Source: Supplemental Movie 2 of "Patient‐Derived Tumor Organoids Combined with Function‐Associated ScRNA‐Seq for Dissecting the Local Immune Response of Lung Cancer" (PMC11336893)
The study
The authors make organoids from human lung tumour tissue, place them one by one in the microwells of a chip, treat them with anti-PD-1 or control antibody, and sequence the single cells of each organoid.

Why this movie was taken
It documents the automated single-cell/organoid distribution instrument (SCDI) in its single-organoid mode. The SCDI uses a motorised glass capillary (microneedle), driven hydraulically to take up and release samples, under a built-in microscope camera. No fluorescent marker is described for this movie; the colour tint is not a reporter. Green boxes are drawn by image-recognition software (a YOLO neural network) trained to find the capillary, single cells and organoids; the text on a box gives the class and a percentage, e.g. "Single-organoid(99%)". Single view. The organoid line or patient, any drug treatment, scale, frame interval and playback speed are not stated.

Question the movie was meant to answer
How does the instrument recognise and handle individual organoids during loading and distribution?

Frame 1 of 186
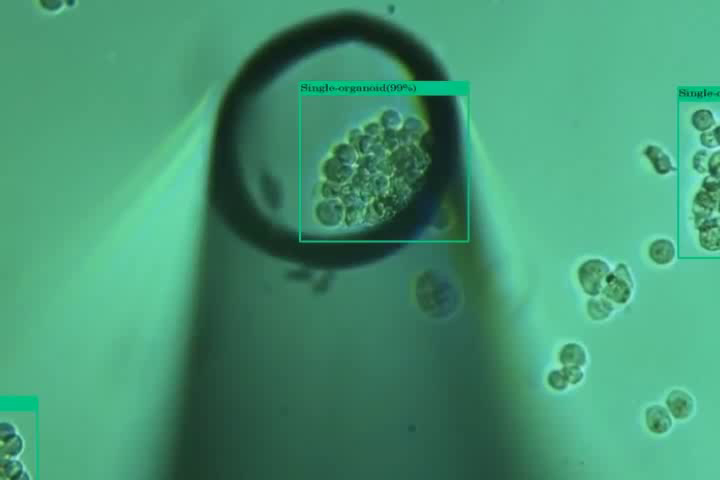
The system is a suspension of lung tumour organoids, each a cohesive cluster of cells grown from patient tissue. In other epithelial cell clusters, E-cadherin holds the cells together and steadies existing contacts (PMC6361217), and organoids made from tumour fragments rather than single cells can keep resident immune cells (PMC11385579). Such a cluster would be a small sample of its local tumour environment, so the study needs to move it whole, without shearing it apart or carrying along stray cells, before anti-PD-1 treatment and sequencing. Here a hydraulic glass capillary does the moving, and the movie tests whether software can find an organoid and guide its capture.

At the start, one organoid of a few dozen visible cells lies within the outline of the capillary mouth, classified as a single organoid at 99%. A still image cannot show whether it is already inside the bore or still lies beneath it. Its cells bulge as separate spheres, as in a loosely compacted, grape-like cluster rather than a smooth, lumen-bearing cyst. One flank is granular, possibly from stressed or dying cells, though nothing here reports viability. Two more clusters are boxed at the field's edges, while nearby single cells and groups of two to about four, perhaps shed or never incorporated, carry no box, so the detector is separating multicellular organoids from loose cells.

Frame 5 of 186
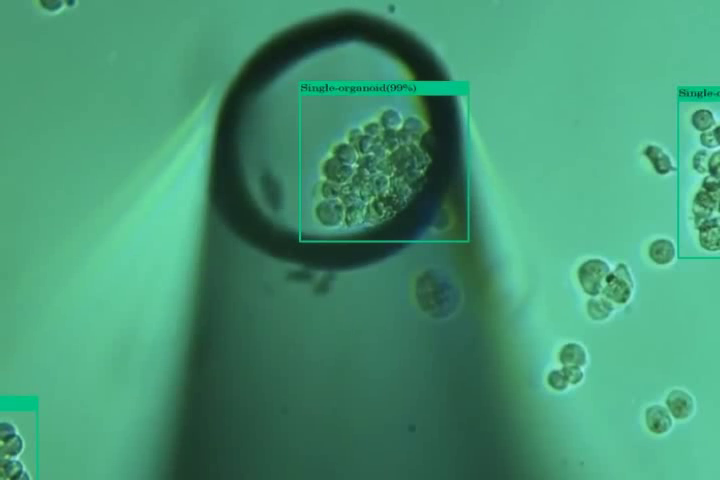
The organoid is at rest: neither it nor the loose cells around it move over these frames, and none of its cells separate or deform. That argues against appreciable flow at the capillary mouth, so hydraulic uptake has probably not begun, although so short a stretch cannot exclude very slow suction. It also says little about how strongly the cells adhere, because their junctions have not yet been visibly loaded.

The organoid's cells are in focus together with the free cells outside, while the glass rim is blurred. The organoid therefore probably still rests on the dish floor beneath the mouth rather than inside the bore. A rounded cell faintly visible beyond the rim, within the detection box, may be part of the cluster extending under the glass; if so, the organoid is not yet centred for capture. The classification holds at 99%, as expected for a stationary target.

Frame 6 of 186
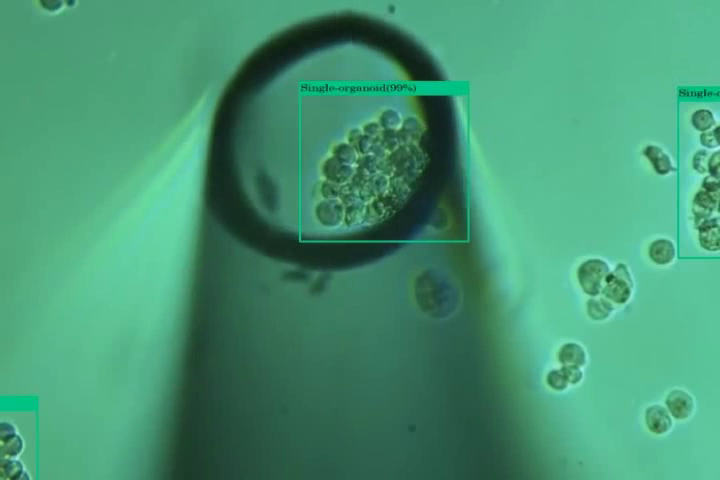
The organoid stays put while the capillary begins to slide sideways over it, so the glass neither carries nor visibly drags it. The mouth and the smudges attached to it shift together by a small fraction of the bore width, yet the organoid's exposed cells keep their positions relative to one another and to the free cells outside. This strengthens the earlier reading that the cluster rests on the dish floor beneath the mouth rather than inside the bore. Settling under its own weight, perhaps with weak attachment to the floor, is probably enough to hold it against the slight flow stirred by the moving glass.

The granular flank is now a little more hidden by the rim, but this is masking, not cell loss. The move leaves the organoid slightly less centred, so it may be a positioning step or a brief drift rather than final alignment. Nothing yet indicates suction.

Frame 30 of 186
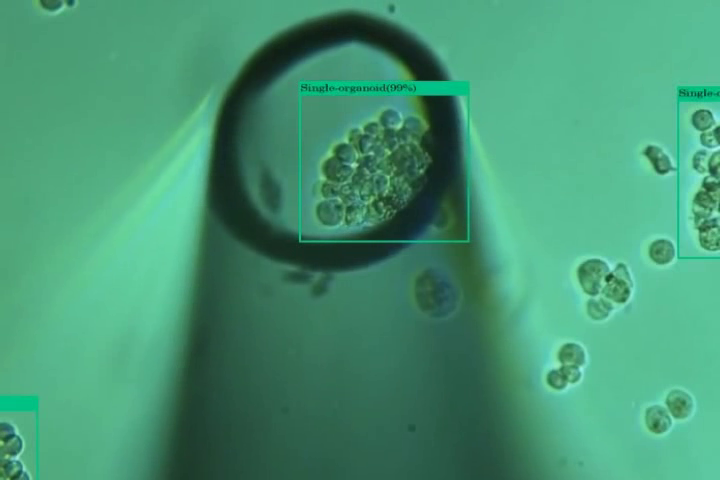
The organoid remains at rest and intact while the capillary wavers back and forth over it, by about one to two percent of the bore width each way. Its cells keep the same arrangement and stay level with the free cells outside, so there is still no sign of suction or of drag strong enough to shift the cluster. A thin strip of the granular flank reappears when the rim moves off it, confirming that its earlier disappearance was masking rather than cell loss. The glass returns close to its starting place and slips away again before ending slightly nearer to it, so this is not a steady centring move. Vibration or loose positioning of the glass is the simplest reading, and the earlier sideways slip was probably part of it.

A rounded, lumpy body seen through the capillary wall also stays nearly fixed as the glass moves, so it probably lies on the floor beneath. It may be a small cell cluster, blurred by the glass, and it has no box. If suction reached it, it could contaminate a sample meant to represent one organoid.

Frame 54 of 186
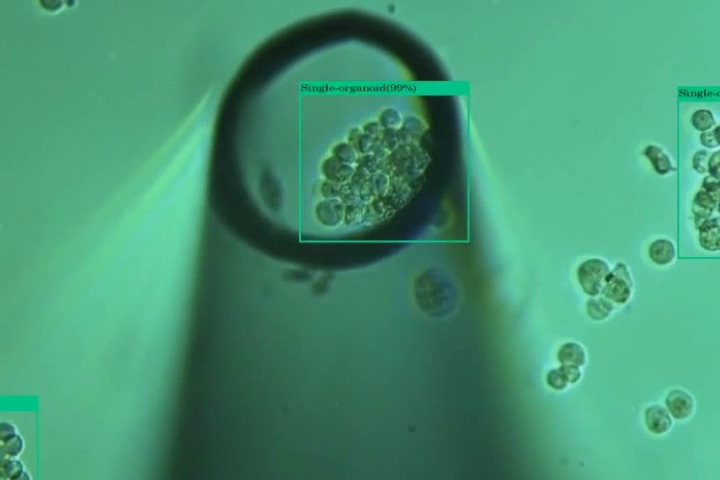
The organoid stays at rest and intact. Its rounded cells keep the same neighbours, the granular flank sheds nothing, and the free cells and the lumpy body behind the glass do not move. The capillary keeps wavering by up to about one percent of the bore width and ends less than a hundredth of the bore from where it began, so it is neither homing in on the cluster nor leaving it. With no cell drawn toward the mouth over this longer stretch, effective suction still appears to be off. The organoid's junctions therefore remain untested, and its lasting shape shows only that it holds together when undisturbed.

The detection boxes and the 99% score are also unchanged, even though the rim crossing the organoid keeps shifting. I earlier read the steady score as what a stationary target would give, but it could equally be one stored detection left on display, so it is weak evidence for continuous tracking.

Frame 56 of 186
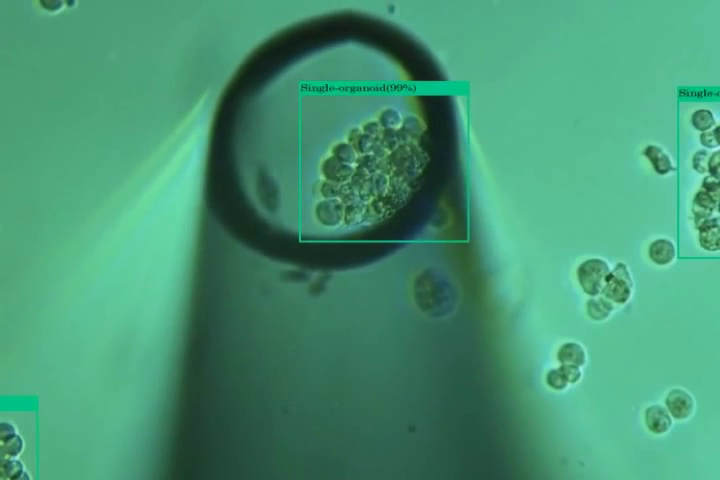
The organoid stays anchored in place while the capillary slips sideways again, by a little over one percent of the bore width in a single jump between frames 54 and 55. The rim and the smudges that move with it shift away from the organoid's centre, so a little more of the granular flank is masked. The exposed cells keep their neighbours and their positions relative to the free cells outside, so the sideways motion transmits no visible drag to the cluster, and nothing suggests suction.

This slip goes in the same direction as the first one and is of similar size to the wavering seen since. Stepwise motor adjustment or vibration of the glass would fit, and a deliberate centring move does not. The organoid's box does not follow the rim, which fits either a detection tied to the stationary cluster or a stored one.

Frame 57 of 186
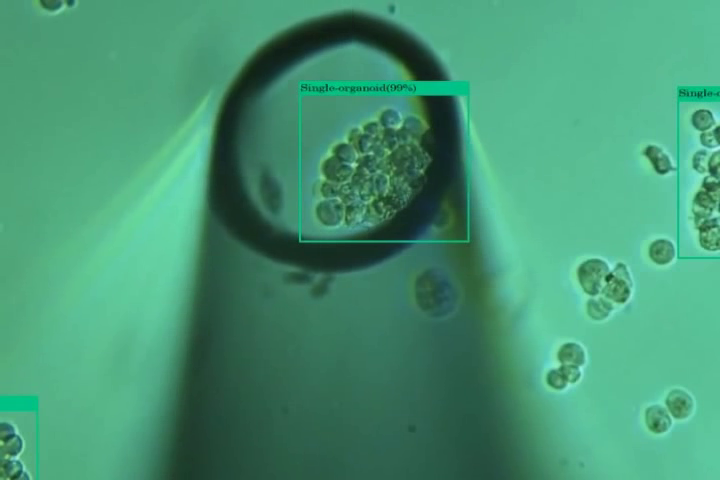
The organoid stays put and intact while the capillary jumps back across it, reversing the last slip within a single frame. The rim and its smudges move by about two percent of the bore width, toward the granular flank and slightly along the shaft. A thin strip of granular cells at that flank is uncovered, still joined to the cluster. The exposed cells keep their neighbours, and neither the free cells nor the lumpy body behind the glass moves. Even so abrupt a motion therefore transmits no visible drag, as expected if the organoid rests on the floor with the glass held clear of it.

The direction favours centring, but a slip and its reversal so close together, like the wavering before them, suggest vibration or small motor steps of the glass rather than deliberate alignment. Part of the cluster probably remains under the rim. No cell is drawn inward, so suction still appears to be off.

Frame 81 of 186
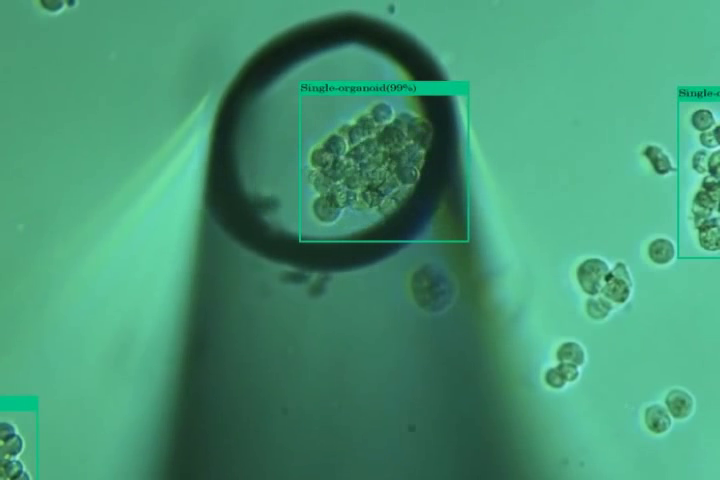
Suction has probably begun, and the organoid is responding as a single body. At frame 60 its cells edge by less than one percent of the bore width; then, between frames 76 and 79, it shifts toward the bore centre by up to about five percent and rolls. Cells that were under the rim come into view and rounded cells replace much of the granular face. The glass moves no more than about one percent during the roll, and larger earlier slips left the cluster still, so a nudge from the capillary is unlikely. A dark smudge inside the mouth also swings toward the shaft, while those outside stay with the rim, which fits fluid entering the bore.

The force falls off with distance: the lumpy body behind the glass shifts about three percent of the bore width toward the mouth, the nearest free triplet about one percent, and farther cells hardly at all. The cluster sheds no visible cells, a first sign that its junctions withstand mild loading. The rounded cell beyond the rim is no longer visible, probably because it moved with the cluster. The unmoved box strengthens the case for a stored detection.

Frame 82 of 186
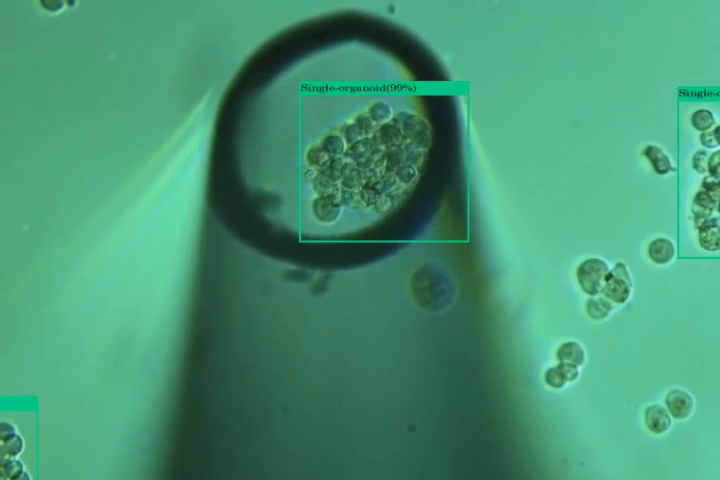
The organoid keeps rolling slowly as one body, probably under weak, local flow into the capillary mouth. Most of its cells shift slightly toward the bore centre, by about one percent of the bore width, while the large rounded cell at its lower tip hardly moves. The cluster is therefore pivoting or tilting, perhaps because that tip still touches the floor. Over the same frame the rim slips about as far the opposite way, away from the organoid's direction of travel. This weakens the idea of a nudge from the glass and favours fluid drag, although settling after the earlier roll could look similar.

Neighbouring cells stay together and none is shed, so their adhesion holds under this small load. Their outlines look crisper, but changing focus or video compression could explain that as well as lifting. The free cells and the lumpy body behind the glass stay put, and the organoid has not yet visibly travelled up the bore.

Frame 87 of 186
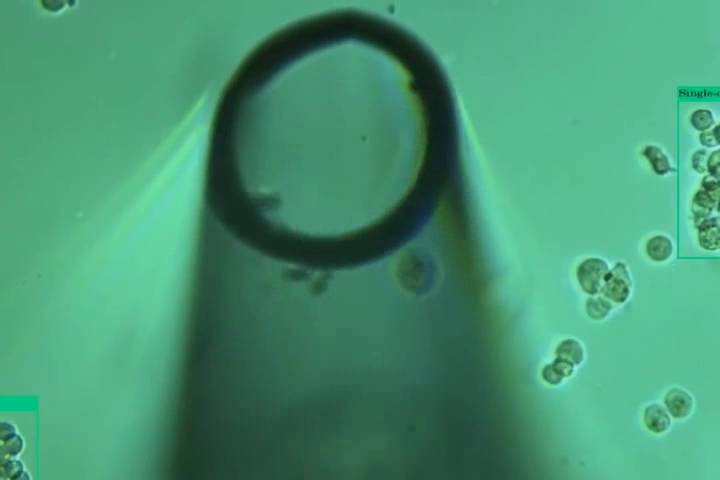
The capillary now takes up the organoid in a sudden pulse of suction. The cluster barely moves through frame 85, then leaves the mouth entirely by frame 86, when a blurred smear appears inside the shaft just behind the rim. By frame 87 a fainter dark blur lies farther up the bore, probably the same organoid being carried along out of focus.

No cells remain on the floor where it lay, only a tiny speck, so its grip there was weak and its cell-cell adhesion probably outlasted the pull. The blur cannot show whether it stayed whole inside the glass.

The lumpy body behind the glass moves toward the mouth and nearby free cells shift very slightly the same way, but none is seen entering. Inflow therefore falls off steeply with distance, which favours capturing one organoid without its neighbours. The target's box lingers over the empty mouth for one frame, then vanishes, so the detection is refreshed at least intermittently rather than stored permanently.

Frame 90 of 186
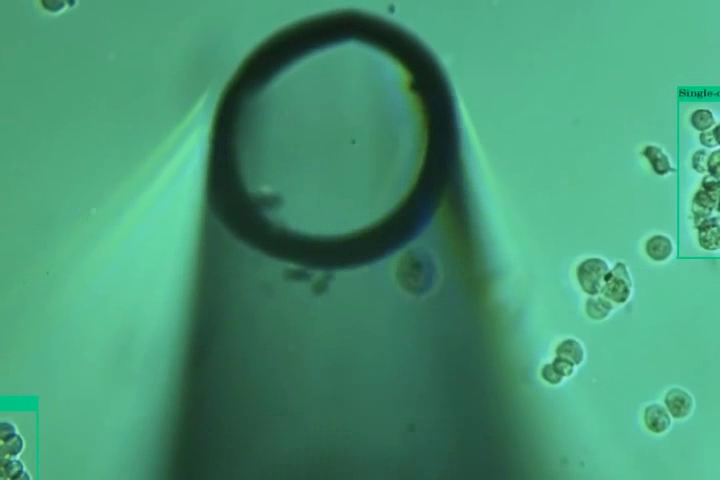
The captured organoid probably travels farther up the capillary. The faint, rounded blur in the shaft does not move from frame 87 through frame 89, then at frame 90 shifts away from the mouth until only its trailing edge remains at the limit of view. Its departure is therefore travel up the bore rather than only a loss of focus. The blur stays a single body with nothing seen trailing it, but its cells cannot be resolved, so its integrity still cannot be judged.

Weak inflow seems to persist. At frame 90 the tiny speck left under the mouth shifts toward the bore centre by about six percent of the bore width, and a small particle outside the glass moves toward the mouth. Opposite directions of travel argue against stage drift and fit fluid converging on the opening. The standstill followed by a jump could mean pulsed suction, but is more likely a repeated image, because the free particles stand still and jump with it.

Neighbouring cells and the lumpy body behind the glass hardly move. Settling or weak floor contact probably resists a flow that still moves lighter debris, so this residual suction draws in no visible bystander cells, helping keep the sample to one organoid.

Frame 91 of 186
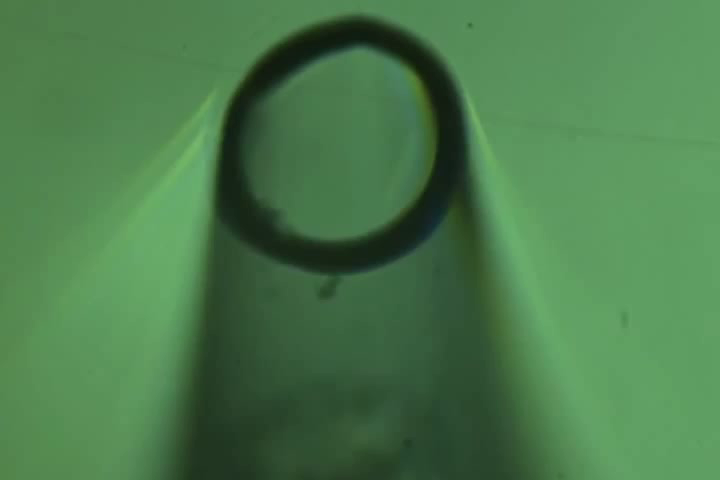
The organoid has probably been carried to its delivery site. Between these two frames the free cells, the neighbouring boxed clusters and the lumpy body behind the glass all vanish together, leaving a cell-free floor crossed by a faint straight line. No suction could clear a field like that in one frame, so the movie has most likely cut to another location, perhaps the microwell chip. The time skipped is unknown.

The capillary is recognisably the same, with its distinctive mouth outline and one smudge still below the rim. The lumpy body's absence supports the earlier reading that it lay on the floor rather than on the glass.

A broad, mottled, defocused patch now sits well back in the shaft. It is probably the captured organoid held in the bore, though a structure beneath the glass could look similar. Its cells cannot be resolved, so its integrity remains untested, and it carries no detection box. Nothing has emerged from the mouth, so release is not yet visible.

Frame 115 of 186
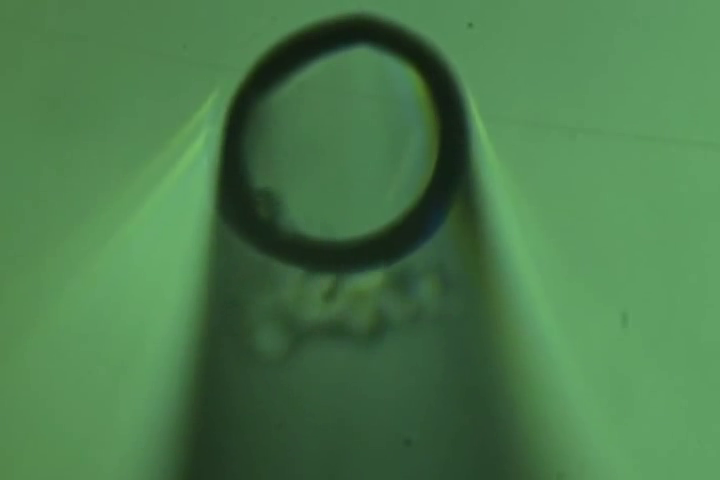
The captured organoid is now being pushed back down the bore for release, and it stops just short of the mouth. Between frames 96 and 113 the cluster advances toward the rim by about half a bore width, while the floor line and floor specks stay fixed and the glass wavers by no more than about two percent. That settles the earlier doubt: the patch is inside the capillary, not beneath it. Its travel is uneven, with quick advances through frame 99, smaller ones to frame 105, another jump at frame 106, then only a slow creep. That fits hydraulic expulsion in small steps, though uneven video timing could contribute. The smudge inside the mouth shifts slightly toward the opening, consistent with outflow.

As the organoid nears the focal plane at the mouth, it resolves into a lobed, irregular cluster with a rounded cell at one edge. These parts advance together and none visibly separates, so cell adhesion has probably survived uptake and transport largely intact. Its broad shape across the bore may reflect its new orientation or some loosening. No cell has yet left the capillary.

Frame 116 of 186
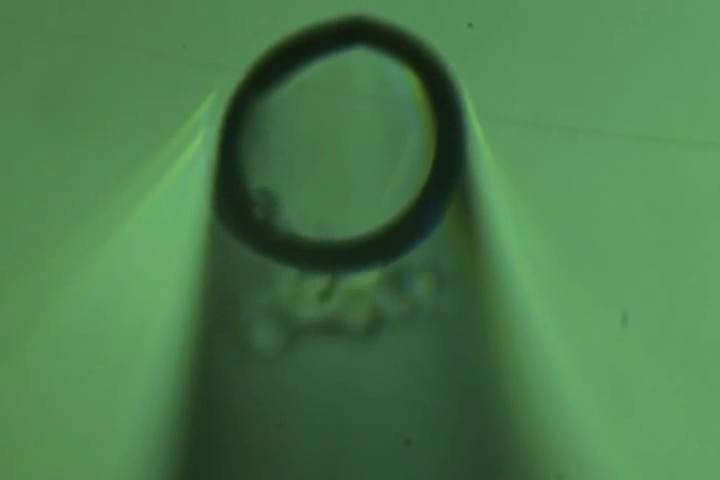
The organoid now rides with the capillary, which confirms that the glass holds it. The mouth slips sideways by about two percent of the bore width, and the cluster's lobes and rounded edge cell shift with it by a similar amount, while the floor specks, including one seen through the shaft, stay fixed. Before uptake, slips of this size passed over the resting organoid without moving it. Now the walls and the fluid they enclose probably carry it along.

The cluster also edges slightly closer to the rim, so the slow outward creep probably continues, although a step this small could partly reflect refraction through the shifted glass. Its lobes keep their arrangement and none separates, but so gentle a move loads the junctions very little. No cell has entered the open mouth, so release has not yet happened.

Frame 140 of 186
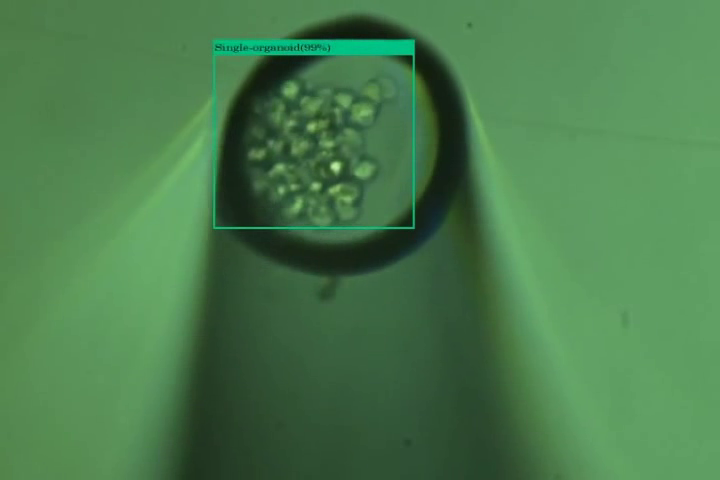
The capillary has now expelled the organoid, and adhesion between its cells has largely survived uptake, transport and release. The cluster creeps toward the rim through frame 129, its trailing edge cell advancing by about an eighth of the bore width while material, probably its leading cells, begins to show inside the lower rim. It then fills the mouth by frame 130, so a brief pulse of outward flow probably overcame whatever drag or wall contact held it back. At frame 134 it slides sideways by about a tenth of the bore width and turns, coming into sharper focus, and at frame 136 it moves outward by about four percent. After that it moves only slightly, with a small sideways shift at frame 140 that matches the glass. That fits outflow fading as the cluster settles, although only withdrawal of the glass would prove it has left the bore.

A few dozen rounded cells remain grouped, a number compatible with the original organoid, and none is seen drifting free. Several bulge from the edge with visible gaps, and a pair at the far upper edge folds in toward the rest, so some loosening is possible, but cells veiled by the rim prevent a full count. The detector, which gave no box inside the shaft or in the first four frames at the mouth, reports one organoid at 99% from frame 134. That confirms a recognisable cluster was delivered, not that its cells are alive.

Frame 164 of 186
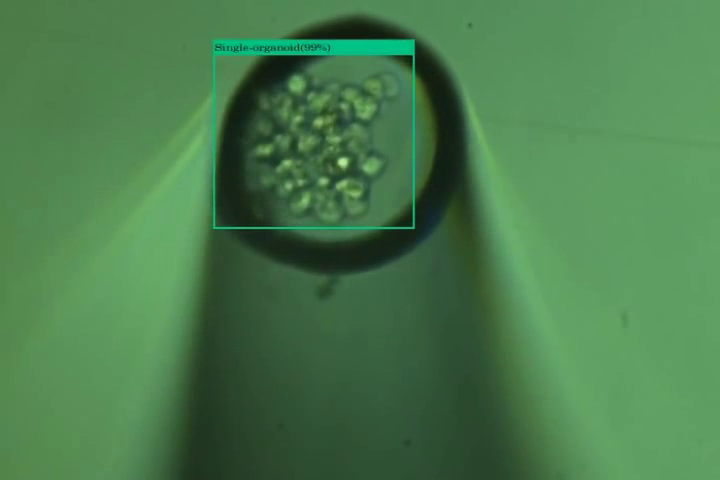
The organoid is still not at rest: it creeps across the mouth as one body, probably under weak residual outflow or while slowly rolling and settling. Most cells drift in small steps by about 5% of the bore width overall, roughly 4% sideways, away from the overlapping rim, and 2–3% outward from the shaft, while floor specks stay fixed.

The capillary wavers by about a hundredth of its bore each way and ends displaced partly opposite to the cluster, so the glass no longer carries it as it did inside the shaft. That supports release from the wall, though not yet complete exit from the bore.

The cells keep their neighbours and none is shed, so adhesion holds under this gentle load. The pair at the far upper edge moves little more than a third as far sideways as the rest. The rest moves almost as a rigid body with a very slight pivot, too little to explain that lag, so the pair is probably closing up on the cluster, as a loosely attached edge would. The unchanged box and 99% score do not follow this creep, again consistent with a stored detection.

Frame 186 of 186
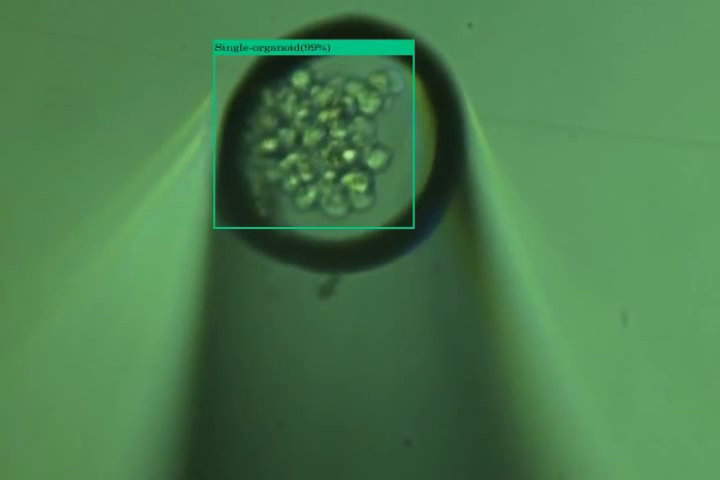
The organoid keeps creeping outward as one body, probably under weak residual outflow or while still settling. Its cells drift by about 5% of the bore width over the interval, about equally away from the overlapping rim and outward from the shaft, while floor specks stay fixed and the glass wavers by only a hundredth or two of its bore. Drift away from the shaft argues against renewed suction.

Cells along the cluster's upper edge move less far sideways than those lower down, and cells on the far side move farther outward than those near the overlapping rim. The two gradients together fit a pivot of the whole cluster by about one degree. The edge pair now moves almost with the rest, so its earlier closing-up has nearly stopped. Granular material near the lower rim shows a little more clearly; it could be unmasked cells or debris.

Neighbouring cells stay grouped and none is shed, so adhesion has visibly survived transfer. The movie ends before the capillary withdraws, so complete exit, final placement in a microwell and cell viability remain unproven.

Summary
The system is a patient-derived lung tumour organoid, a cluster of a few dozen rounded cells whose mutual adhesion lets a hydraulic capillary move it as one unit. Through frame 59 it rests on the dish floor beneath the mouth while the glass wavers over it by one to two percent of the bore width without dragging it. It edges slightly at frame 60, then shifts and rolls as one body at frames 77–79 while the glass is almost still, probably under weak suction. It leaves the mouth at frame 86, and blurs in the shaft at frames 86–90 are probably the organoid travelling up the bore. Motion of neighbours falls off steeply with distance, so the pull is local. At frame 91 the scene cuts to a cell-free floor, with unknown time skipped. A cluster, presumably the same one, advances down the bore, rides with the glass at frame 116 and appears in the mouth at frame 130. It slides and turns at frames 134–136, then from frame 140 to 186 creeps outward by about a tenth of the bore width, pivoting slightly, with no visible shedding. Adhesion therefore appears to outlast transfer. Viability and final placement are not shown.

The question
The movie answers partly. Recognition: software boxes multicellular clusters as single organoids at 99% (frames 1–86) and leaves nearby single cells and groups of two to about four unboxed. The capillary itself is never boxed here, although it is in the authors' single-cell movie. The target's box lingers one frame after uptake, is absent while the organoid is in the shaft, and returns at frame 134. The box does not follow small movements, so detection is probably intermittent. Handling: one organoid is aspirated (frames 77–87), with no bystander seen entering, then carried across a cut and expelled (frames 91–136). The movie does not show whether detection steers the capillary or triggers flow, the transport itself, withdrawal of the glass, or a recognisable microwell. One example cannot give a success rate.

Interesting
1. The organoid looks looser after release (frame 186) than before uptake (frame 82), with bulging edge cells and visible gaps, and one edge pair folds in toward the rest (frames 134–164). Shear may have strained its junctions, which could affect stress genes in later sequencing. Confidence is low, because orientation, focus and contrast also differ. Test: image clusters in 3D before and after transfer with E-cadherin and viability stains, and sequence untransferred controls.

2. One face of the organoid is granular while others carry smooth, rounded cells, most clearly before it rolls (frames 1–76). This could be local death, debris or a different cell type. The difference is clear; its cause is not. Test: annexin V/propidium iodide with EpCAM and CD45 staining.

3. The organoid comes off the floor leaving only a tiny speck (frame 87), while the nearest free triplet moves about 3% of the bore width and farther cells less. Floor adhesion is probably weaker than cell–cell adhesion, moderately sure. The lumpy body behind the glass shifts by more than a tenth of the bore width toward the mouth, so carry-over remains possible. Test: vary suction and spacing, then count captured cells using differently labelled neighbours.

